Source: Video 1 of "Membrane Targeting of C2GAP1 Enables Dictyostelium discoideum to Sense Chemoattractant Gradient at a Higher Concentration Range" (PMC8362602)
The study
The authors image living, chemotaxis-competent Dictyostelium cells to ask what controls where C2GAP1, a Ras-inactivating protein with a C2 (calcium-binding) domain, sits in the cell, and what it does in chemotaxis.

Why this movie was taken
To compare C2GAP1 in cells with altered calcium handling. Green is C2GAP1-YFP. Red is Alexa 594 dye mixed with the cAMP, so it shows when the evenly applied stimulus arrives (added at time 0; 10 µM in the legend, 1 µM in the text). Six panels: rows are wild type (top), iplA- lacking the IP3 receptor (middle) and cbpG- lacking a calcium-binding protein (bottom); left column untreated, right column with 5 µM latrunculin B, which blocks actin polymerization and stops migration. Confocal microscopy. Each panel has its own clock (min, or s at bottom left); panels end at different times and then go black. Scale bars 10 µm (left), 5 µm (right).

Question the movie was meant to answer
Where is C2GAP1-YFP before and after uniform cAMP, does this change over time, and does it differ between genotypes or with latrunculin?

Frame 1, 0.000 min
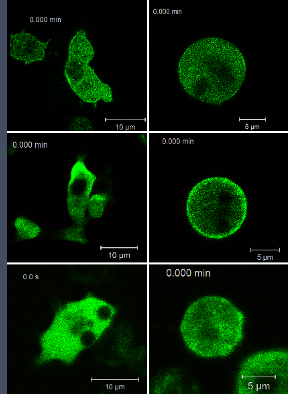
These starved Dictyostelium amoebae follow cAMP, which binds the receptor cAR1 and, through a G protein, activates Ras at the membrane within seconds. Ras drives the PI3K and actin responses that push out a leading front, and RasGAPs such as C2GAP1 switch it off so that the cell can adapt. cAMP also raises cytosolic calcium, largely through IplA. Because many C2 domains bind membrane lipids when calcium rises, the experiment asks whether losing IplA or CbpG changes when C2GAP1 reaches the membrane and how long it stays. Uniform cAMP gives no direction, so recruitment should occur all around the cell, and latrunculin separates it from changes in cell shape.

The cells are still at rest, with no Alexa 594 dye visible around any of them. C2GAP1-YFP is mainly cytosolic and excluded from round compartments, probably vacuoles or nuclei. Wild-type cells show a faint edge signal. The latrunculin-treated cbpG- cell carries a thin, patchy C2GAP1 line along roughly half its edge, and the untreated cbpG- cell is so bright inside that no rim shows. The latrunculin-treated iplA- cell already has a distinct rim nearly three times brighter than its interior, so some membrane binding needs neither IplA nor intact actin. Other work also finds C2GAP1 on the membrane of resting latrunculin-treated cells (PMC13163001), so one cell cannot establish a genotype difference. The untreated cells are elongated or irregular, whereas the latrunculin-treated ones have rounded up, as expected without a working actin cortex.

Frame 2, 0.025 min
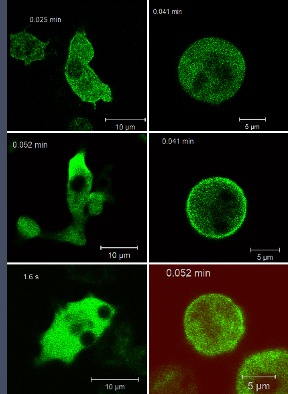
The stimulus has reached only the latrunculin-treated cbpG- cells: by about 3 s on that panel's clock, Alexa 594 dye surrounds them evenly, so their receptors are now exposed to cAMP from all sides. C2GAP1 stays as it was at rest, mostly cytosolic with a thin, patchy line along part of the edge. That line is no stronger relative to the interior than before the dye, so recruitment has not begun. Binding of cAMP and Ras activation take seconds, so a full rim would not necessarily be expected yet.

No dye has appeared in the other five panels, which extend the resting baseline. The latrunculin-treated iplA- cell keeps its rim, supporting stable membrane binding before stimulation rather than a passing fluctuation. The untreated iplA- cell pushes its tip forward, with C2GAP1 signal strong there; this is probably spontaneous motility, and a thicker tip could account for some of the signal.

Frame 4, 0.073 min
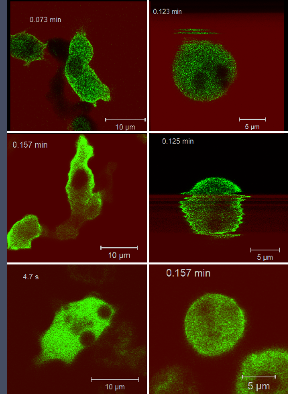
C2GAP1 has moved to the plasma membrane in the untreated iplA- cells, about 3 s after the dye swept over them. A sharp rim now outlines the large cell and its neighbour, and the signal inside the large cell's body has thinned by about a third, so cytosolic protein has probably bound the membrane. Dye delivery may have shifted focus, but rim gain with interior loss favours translocation. Recruitment can therefore start without IplA. Since iplA- cells lack the normal cAMP-evoked calcium rise (PMC555532), lipids or an upstream signal such as the G protein may draw C2GAP1 in.

The cbpG- cells show no gain. The latrunculin-treated one keeps only its resting, patchy edge line about 6 s after dye arrival. The untreated one shows no rim, but its dye arrived less than 2 s earlier, too recently to call it slow, and its intense cytosolic signal could mask one.

In wild type, dye has only just arrived, and the untreated cells have not yet measurably gained edge signal. Both the wild-type and iplA- latrunculin-treated cells were jolted as dye entered mid-scan, so their distorted outlines cannot be read as responses.

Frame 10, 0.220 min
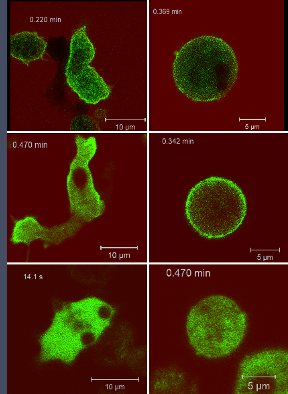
C2GAP1 now moves from cytosol to membrane in wild type. The untreated cells gain a continuous rim within about 5 s of dye arrival and still hold it at 9 s, while their interiors dim by roughly 15-20%. The latrunculin-treated cell forms one within about 3 s and keeps it, already weakening, to about 15 s, so recruitment needs neither polymerizing actin nor migration. The latrunculin-treated iplA- cell brightens its existing rim slightly while its interior dims, so cAMP adds a little to its resting binding.

In untreated iplA- cells, the rim stands out for over 10 s, then loses contrast by about 20 s, mainly because C2GAP1 refills the cytosol; one flank of the large cell stays bright. Recruitment there is thus transient, as adaptation would predict. The lower cell also contracts and the large cell's front narrows behind its tip, so shape change contributes to the pattern.

Neither cbpG- panel gains a rim. In the latrunculin-treated cell, the resting edge line instead fades, until by about 25 s the edge is no brighter than the cytosol. cAMP may have released C2GAP1 there, though a slow focus shift could also soften the edge. Bright cytosol could still hide weak binding.

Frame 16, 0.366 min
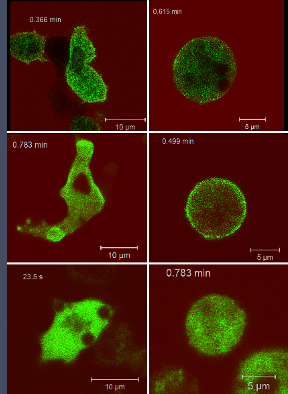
C2GAP1 is now leaving the membrane in wild type too. By roughly 18 s after the dye, the untreated cells' edges stand out about as weakly as at rest, and by about 30 s the latrunculin-treated cell has only a faint, patchy rim. Release therefore needs neither IplA loss nor migration, and probably reflects adaptation as the early signals subside. The untreated iplA- cell's cytosol refilled on a similar or slightly slower schedule, so losing IplA did not speed release; other work reports prolonged C2GAP1 binding in these mutants (PMC9630474). The latrunculin-treated iplA- cell still has a clear rim at about 22 s, but it has lost roughly a quarter of its peak brightness and stands out slightly less than before cAMP. Its interior stays dim.

The untreated iplA- cells have moved on to uneven protrusion. The large cell pushes out shoulders with C2GAP1 stronger along their edges, while the lower cell's rounded end breaks into small projections and another bright region forms nearby. These could be local re-recruitment or retention, or just thicker cytoplasm.

Neither cbpG- panel shows translocation, even at about 44 s with latrunculin, where the resting edge line remains lost.

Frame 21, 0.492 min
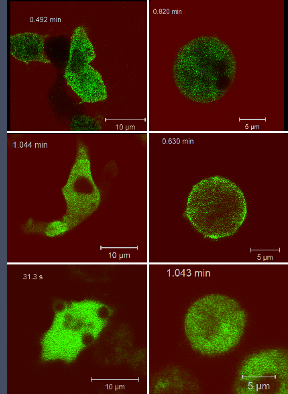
C2GAP1 stays in the cytosol in wild type, completing the transient response to cAMP that remains present. By about 42 s after dye arrival, the latrunculin-treated cell has lost nearly all its rim, and by about 25 s the untreated cells show only the weak edge signal they had at rest. Ongoing dye makes adaptation likelier than loss of stimulus.

The latrunculin-treated iplA- cell keeps a clear, patchy rim at about 30 s, when its wild-type counterpart had only a faint one. The rim is nevertheless about a third dimmer than at its peak, and its contrast with the interior has dropped below the resting level. This cell therefore also turned its response down, from a much higher resting level, although its interior has not refilled.

The untreated iplA- cell's blunt, C2GAP1-rich front steadily narrows and dims, and its shoulder edges soften. The protrusion is probably retracting, or lifting out of focus, so its C2GAP1 enrichment was not lasting. The neighbour's fine projections fade too.

Neither cbpG- panel develops a clear rim, even near 59 s with latrunculin.

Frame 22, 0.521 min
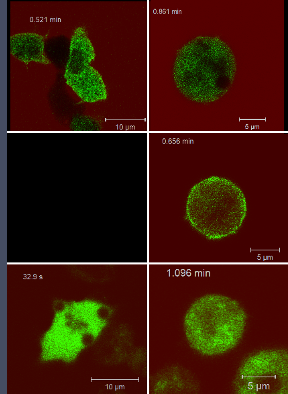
The system barely changes over these few seconds, with C2GAP1 near a steady state in every panel still running. The untreated iplA- recording has ended, so its blackout is not a biological event. Its last view, roughly 56 s after dye arrival, showed C2GAP1 spread through the cytosol without a clear rim, so within that window the first recruitment had reversed and no lasting second one had formed.

Wild-type C2GAP1 stays mostly cytosolic with cAMP still present, consistent with adaptation: the latrunculin-treated cell remains nearly rimless at about 44 s, and the untreated cells keep only weak edge signal. The latrunculin-treated iplA- cell's rim, weakened since its early peak, has levelled off around a dim interior at about 32 s, so release from the membrane has stopped well short of wild type's.

The latrunculin-treated cbpG- cell still has no rim at about 1 min, and its resting edge line has not returned. Late recruitment is therefore less likely, though weak binding could be hidden.

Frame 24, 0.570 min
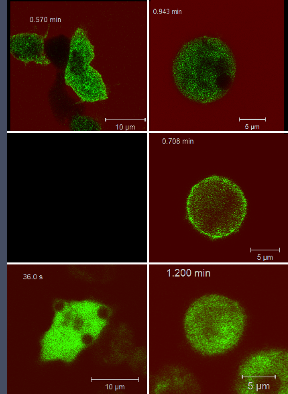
Wild-type C2GAP1 stays in its adapted, mostly cytosolic state while cAMP is still present. The latrunculin-treated cell remains nearly rimless at about 49 s after dye arrival. The untreated cells keep a weak edge signal at about 30 s, and fine projections and the left cell's corner extend slightly. The edge is no brighter overall, so protrusion is resuming without a detectable second recruitment.

The latrunculin-treated iplA- cell's reduced rim stays level around a dim interior at about 35 s, so its remaining membrane pool is stable for now.

The cbpG- cells still show no translocation, even at about 69 s with latrunculin. In the untreated cell, the central C2GAP1-poor region resolves into two lobes while cytosol only thinly covers compartments at the margin. These are probably vacuoles moving or changing shape, showing that the cell is alive and active despite lacking a visible rim.

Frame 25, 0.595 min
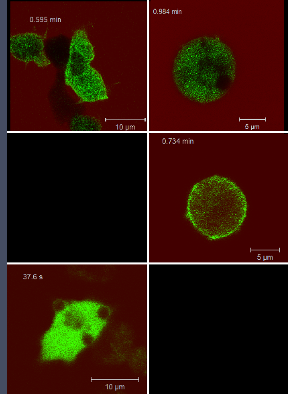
The wild-type cells are extending again about 31 s after dye arrival, while most of their C2GAP1 stays cytosolic. The left cell's corner broadens into a small lobe, and fine projections remain visible beside both cells. None carries an intense C2GAP1 cap, so this probably reflects actin-driven protrusion resuming after adaptation, without strong re-recruitment. The latrunculin-treated wild-type cell stays nearly rimless at about 52 s.

The latrunculin-treated iplA- cell keeps its reduced rim at about 36 s, with no change in its interior.

In the untreated cbpG- cell, the two C2GAP1-poor lobes now appear as one rounded region. They may be contractile-vacuole bladders fusing, or one compartment shifting through focus, so the earlier split need not have been real. C2GAP1 still forms no visible rim there.

The latrunculin-treated cbpG- recording has ended. When last seen, about 69 s after dye arrival, its edge was no brighter than its cytosol, so it had neither gained a rim nor regained its resting edge line.

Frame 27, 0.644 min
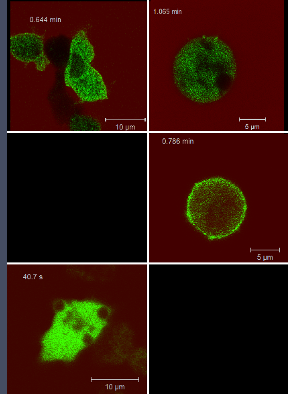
The left wild-type cell is remodelling the lobe it recently extended: over about 3 s its base narrows, leaving a short, knobbed projection that reaches slightly farther from the body. C2GAP1 fills this projection without forming a bright cap, so local actin-driven shape change probably continues without strong re-recruitment about 34 s after dye arrival. The large wild-type cell keeps its weak edge signal, and the latrunculin-treated one stays nearly rimless at about 57 s.

The latrunculin-treated iplA- cell's rim is slightly brighter at about 40 s while its interior stays unchanged, a small gain that may be returning C2GAP1 or a focus shift.

In the untreated cbpG- cell, the central C2GAP1-poor region separates into two lobes again, so neighbouring compartments shifting through the focal plane fit better than fusion. One rounded compartment at the cell margin has meanwhile become smaller and less distinct. It could be a contractile vacuole emptying, or a vacuole leaving the focal plane. C2GAP1 still forms no visible rim there.

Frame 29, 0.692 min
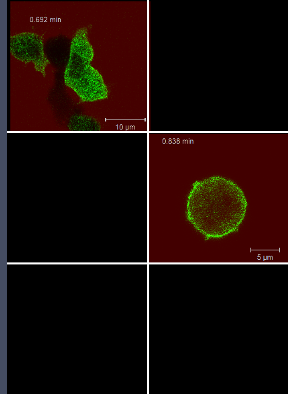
The left wild-type cell keeps reshaping its projection while its C2GAP1 stays mostly cytosolic, about 37 s after dye arrival. Over roughly 3 s the knobbed end tapers to a narrower tip and reaches slightly farther, while its base broadens again. No bright C2GAP1 cap forms, so actin-driven remodelling probably continues without strong re-recruitment. The large cell retains only its weak edge signal.

The latrunculin-treated iplA- cell has regained rim signal by about 43 s: the rim is roughly 10% brighter than a few seconds earlier and again stands out about as much as before cAMP, with no refilling inside. This could be a second, weaker recruitment; other work describes a second wave at around 1 min (PMC13163001), but a focus shift is possible. Small bumps are now clearer along its edge, perhaps blebs or membrane folds where the actin cortex is weakened.

Two recordings have ended. The latrunculin-treated wild-type cell was still nearly rimless when last seen. The untreated cbpG- cell never showed clear translocation, although its very bright cytosol could have masked weak binding, and its marginal compartment was still shrinking.

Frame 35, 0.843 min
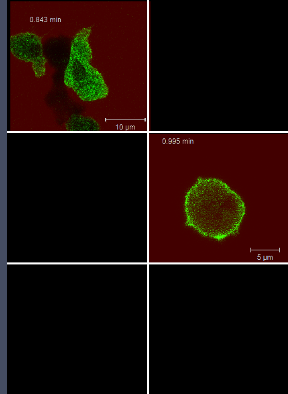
C2GAP1 stays on the membrane of the latrunculin-treated iplA- cell for at least 50 s after dye arrival, with the rim holding near its resting contrast, while that cell gradually loses its round shape. One side flattens, another bulges, and small bumps become corners with brighter C2GAP1 patches. Folded membrane probably packs more rim into these spots, although local recruitment is possible. With actin assembly blocked, a weakened, unevenly attached cortex could cause the deformation. The interior remains depleted.

In the untreated wild-type cells, the weak edge signal has stayed at about the level it reached 20-25 s earlier, so C2GAP1 release was already complete and adaptation is holding at about 46 s. Motility goes on: the left cell's tapered projection rounds into a blunt lobe on a narrow neck, and the large cell's upper end draws out into a curved point. Neither gains a C2GAP1 cap. Neighbours without visible C2GAP1-YFP, seen only because they exclude dye, also change shape, so motility is not limited to the expressing cells.

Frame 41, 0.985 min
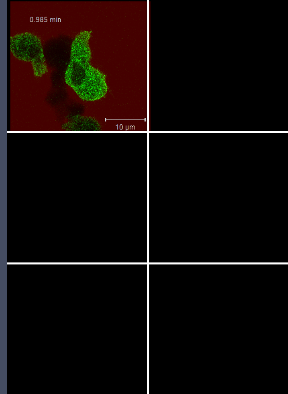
The latrunculin-treated iplA- cell partly returns toward a round outline while C2GAP1 stays on its membrane. Over about 5 s its flattened side fills out and most corners shrink, leaving one lateral bump and a bright patch on the lower margin. The deformation was therefore at least partly reversible, not a steady loss of shape. Residual cortical tension probably pulls the cell round. The C2GAP1 patch at one corner softens as that corner flattens, favouring folded membrane over local recruitment there. When this recording ends, about 57 s after dye arrival, the rim is still clear, though weaker along the upper margin, and the interior remains depleted.

In wild type, C2GAP1 stays cytosolic at about 54 s with no second rim. The left cell's narrow neck widens into a straight-sided projection, while the large cell's tip shortens slightly and its rear body rounds up. A faint, hair-thin process about 2-3 µm long also becomes visible at that rounded rear. These cells keep remodelling without a C2GAP1 cap, as expected if adaptation to uniform cAMP still allows motility.

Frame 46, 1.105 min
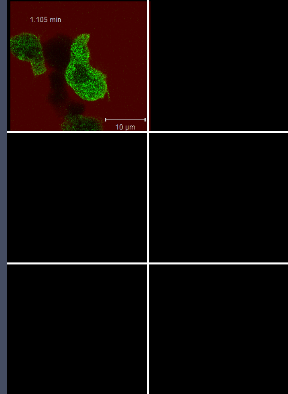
The large wild-type cell's hair-thin rear process becomes clearer while most of its C2GAP1 stays cytosolic, about 62 s after dye arrival. The process brightens over about 3 s while staying roughly 2-3 µm long, then swings closer to the cell. Because it brightens without lengthening, it may be an existing filopodium or retraction fibre drifting into focus rather than one growing now; the movie cannot tell these apart. C2GAP1-YFP is visible along it, but such a thin structure has so much membrane for its volume that this does not show local recruitment.

At the opposite end, the curved tip shortens and blunts without a C2GAP1 cap, and the left cell's projection barely changes. The C2GAP1-poor region inside the large cell rounds up and then becomes irregular, probably a compartment shifting through focus. No second uniform rim has formed, so adaptation to the continuing cAMP holds past one minute in these cells, though no other panel is left for comparison.

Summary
CAMP binds cAR1 and is known to activate Ras and raise cytosolic calcium. C2GAP1, a Ras-inactivating protein, is recruited to the membrane early in this response. At rest it is mostly cytosolic, except in the latrunculin-treated iplA- cell, which already carries a strong rim, and the latrunculin-treated cbpG- cell, which has a thin, patchy edge line. In wild type, C2GAP1 forms a rim all around the cell within about 3-5 s of dye arrival, with or without latrunculin. Edge contrast is back near resting by 18-30 s while dye remains, consistent with adaptation. Untreated iplA- cells form a rim by about 3 s; their cytosol refills by about 20 s, though one flank stays bright longer. The latrunculin-treated iplA- rim strengthens slightly, weakens by about a third by 30 s, then partly recovers by 43 s and lasts to about 57 s. The cbpG- cells gain no rim, and with latrunculin the resting edge line fades by about 25 s. Untreated wild-type cells keep remodelling past one minute without a second rim or C2GAP1 cap.

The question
The movie answers this partly. It clearly shows that wild-type C2GAP1 moves from cytosol to membrane and back (0.000, 0.220 and 0.570 min), and that this needs neither actin polymerization nor migration. Untreated iplA- cells also respond transiently (rim at 0.073, contrast mostly lost by 0.220), so IplA is not required to start recruitment. With latrunculin, the iplA- rim exists at rest and never empties as wild type's does (0.000 to 0.843), which fits published work reporting prolonged C2GAP1 binding in iplA- cells and calcium as a negative regulator (PMC9630474). The cbpG- cells show no visible translocation (0.220, 0.570), suggesting CbpG may be needed, though bright cytosol could mask weak binding. With few cells, unequal expression and no calcium readout, genotype differences remain provisional.

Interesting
First, the latrunculin-treated iplA- cell holds C2GAP1 on its membrane before cAMP, and its rim weakens (0.492) and then recovers (0.692) instead of emptying. Calcium entering through IplA might normally promote release, and the recovery might be a second recruitment. Confidence is low, from one cell, and a focus shift could contribute to the recovery; image many cells before and after latrunculin, with a membrane marker and Ras and calcium reporters.

Second, the latrunculin-treated cbpG- cell starts with a patchy edge line (0.000) that is gone by 0.220. cAMP may release C2GAP1 there, or the focus may have drifted. Confidence is moderate for the loss, low for its cause; co-image a membrane marker, match expression levels, and add an unstimulated control.

Third, wild-type cells resume protrusion (0.595-0.985) without a C2GAP1 cap. Protrusion may not need strong C2GAP1 recruitment under uniform cAMP. Confidence is moderate, since weak enrichment could be missed; co-image active Ras, F-actin and a volume marker, and compare with c2gapA- cells.

